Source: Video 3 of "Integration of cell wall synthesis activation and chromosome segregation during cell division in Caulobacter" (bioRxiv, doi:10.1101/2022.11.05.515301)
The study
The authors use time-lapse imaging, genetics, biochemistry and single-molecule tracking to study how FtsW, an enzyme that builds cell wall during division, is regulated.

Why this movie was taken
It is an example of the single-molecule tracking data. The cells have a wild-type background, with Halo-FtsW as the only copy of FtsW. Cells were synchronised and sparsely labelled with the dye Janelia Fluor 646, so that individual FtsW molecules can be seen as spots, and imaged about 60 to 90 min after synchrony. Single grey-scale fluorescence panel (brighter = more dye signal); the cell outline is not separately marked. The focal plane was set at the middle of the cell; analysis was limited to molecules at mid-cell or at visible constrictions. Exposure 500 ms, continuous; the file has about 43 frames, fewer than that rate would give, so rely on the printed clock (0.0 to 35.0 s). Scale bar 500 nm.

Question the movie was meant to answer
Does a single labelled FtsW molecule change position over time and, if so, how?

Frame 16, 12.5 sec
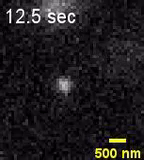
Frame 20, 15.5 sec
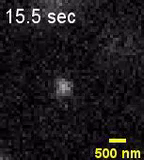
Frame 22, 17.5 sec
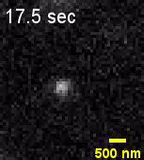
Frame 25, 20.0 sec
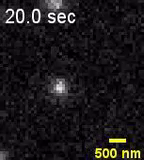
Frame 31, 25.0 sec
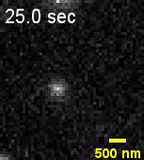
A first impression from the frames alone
FtsW crosses most of a cell width, stops near the presumed edge and turns back. The spot moves outward with pauses from 10.5 to 22.5 s, stays about 430 nm from its start until 25.5 s, then returns part of the way by 35.0 s. The outward path is almost perpendicular to the early haze axis. Dwelling little changed at the start and again at the far side is what a ring seen in projection would give, because motion at each edge runs along the line of sight. Constant circling is not a full fit: FtsW stands still from 30.5 to 33.0 s part-way across, and by 35.0 s it has returned only about 150 nm. A switch to an oppositely treadmilling FtsZ filament, or real pauses combined with circling, are alternatives.

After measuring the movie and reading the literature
FtsW crosses the cell and turns at its edge
One cell-wall-building FtsW molecule crosses the division site in about 12 seconds, halts near the cell edge and comes part of the way back; the paper already plots this same track, and whether the molecule reversed or only passed to the other face of the cell cannot be decided from the movie.

FtsW builds wall at the division ring and moves around the cell. From the side, circling looks like a sweep to and fro, so a turn at the edge may be a reversal or only passage to the other face. The tests that would separate these, depth and a ring marker, cannot be run here; the indirect ones I ran do not decide it.

The movement itself is confirmed, in one molecule. The spot goes outward by 335 nm from 10.5 to 22.5 s at 24 nm/s with short halts, stays until 25.5 s, and returns 129 nm by 29.0 s. It then steps 57 nm outward again, stands still at 30.5-33.0 s and resumes the return. Noise is 8-14 nm. The early dwell in the first reader's account is weaker than stated: about 112 nm of movement in 10 s.

The paper shows the cell outline that the movie lacks. In Fig. S2A the cell is about 460 nm wide at the track, and the turn falls at its left edge within about 100 nm (by eye). So 'near the presumed edge' holds.

The cause is open. Constant circling fails (BIC 307). One-way circling with four speed changes gives a radius of 239 nm, near half the cell width (BIC 283.5), but straight segments with reversal do slightly better (277.0). From 10.5 s on, the best arc fit passes the edge moving forward and then steps back at 29-32 s (175.0, against 185.0 for forward-only). I put edge passage at about 50% and true reversal at the main turn at about 35%. Two hoped-for signs of the other face failed: the 63 nm offset of the return path is not significant after allowing for autocorrelation (p = 0.23), and spot width does not change (p = 0.13). Drift could not be checked. A turn at the sides repeats in 1 of 2 other tracking movies, in the FtsW strain, and not in the other wild-type movie.

None of this is new. Fig. S2A iv is the same track: its digitised curve matches mine with R2 = 0.996 at a 12-s clock offset. The authors fit the crossing, the turn, the return and a stationary part, and write that some molecules change direction and speed. Direction changes of division synthases are also reported in B. subtilis and S. aureus, and projection is a known issue of this method.

What remains is a small remark: the plotted example keeps the raw projected scale although Methods mention unwrapping, so its main turn alone does not show that this molecule reversed. It says nothing about the pooled data.

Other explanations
1) True reversal at the main turn, on one face, for example onto an opposite FtsZ filament or by opposed synthases (about 35%). For: straight segments with reversal have the lowest whole-track BIC (277.0); the 57 nm back-step at 29-31 s shows that backward movement occurs in this track; the authors report direction changes. Against: the turn coincides with the cell edge, but this is weak, as the outer fifth of the radius on both sides holds about 40% of a projected circle (geometry). 2) Cell or stage movement contributing to the return (about 12%). For: a -139 nm component along the cell axis and no usable fiducial. Against: it would not explain the 335 nm crossing along the authors' division-plane axis. 3) Replacement by a second molecule (about 3%). For: amplitude dips to 104-144 at 22.5-25 s. Against: position is continuous. Tracking noise is excluded for the crossing and main turn (8-14 nm).

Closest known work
Nearest: the source preprint itself (opened, checks and figures): the same molecule and track, nothing left as new in the movement. PMC9525312 (passages read): E. coli FtsN crossing the short axis, one molecule that 'transitioned between different directions and speeds', n > 100 cells with similar images; states that projection underestimates circumferential displacement and unwraps it. Differs in protein and species. PMC10994842 (passages read): B. subtilis PBP2B in vertical cells changes direction abruptly, so reversal is seen without the edge ambiguity. PMC10994846 (passages read): S. aureus FtsW/PBP1 switches between clockwise and counter-clockwise. PMC7840769 (passages read): E. coli FtsI unwrapped around the ring, directional runs explained by FtsZ treadmilling. PMC6386697 (passages read): S. pneumoniae FtsZ moves both ways around the ring. PMC10683668 (published version of the source) and PMC8085133 (Yang 2021) could not be opened. Left as new: only the remark that this one plotted turn lies at the cell edge.

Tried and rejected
Return-path offset as a sign of the other face: dropped after the circular-shift test (p = 0.23). Spot width as a depth signal: p = 0.13; amplitude higher on return (p = 0.01) but fitted total signal unchanged (p = 0.9). Video 2 as positive control for the offset: up and down sweeps differ by 34 nm (frame-wise p < 1e-7) but this is confounded with slow drift, about 24 nm in the late part alone, and width there shows no difference (p = 0.99). In Video 2 constant circling (BIC 1168) is also worse than straight segments (982), so the control does not favour simple circling either. Free circle fit from 10 s: R 369 nm, too wide for the cell. Corner spot as fiducial: unusable. Some reversal-allowed arc fits did worse than their forward-only versions (k = 3 and 4, whole track), so the optimiser did not always reach the best fit. My principal axis (142 deg) was replaced by the authors' (151-152 deg).

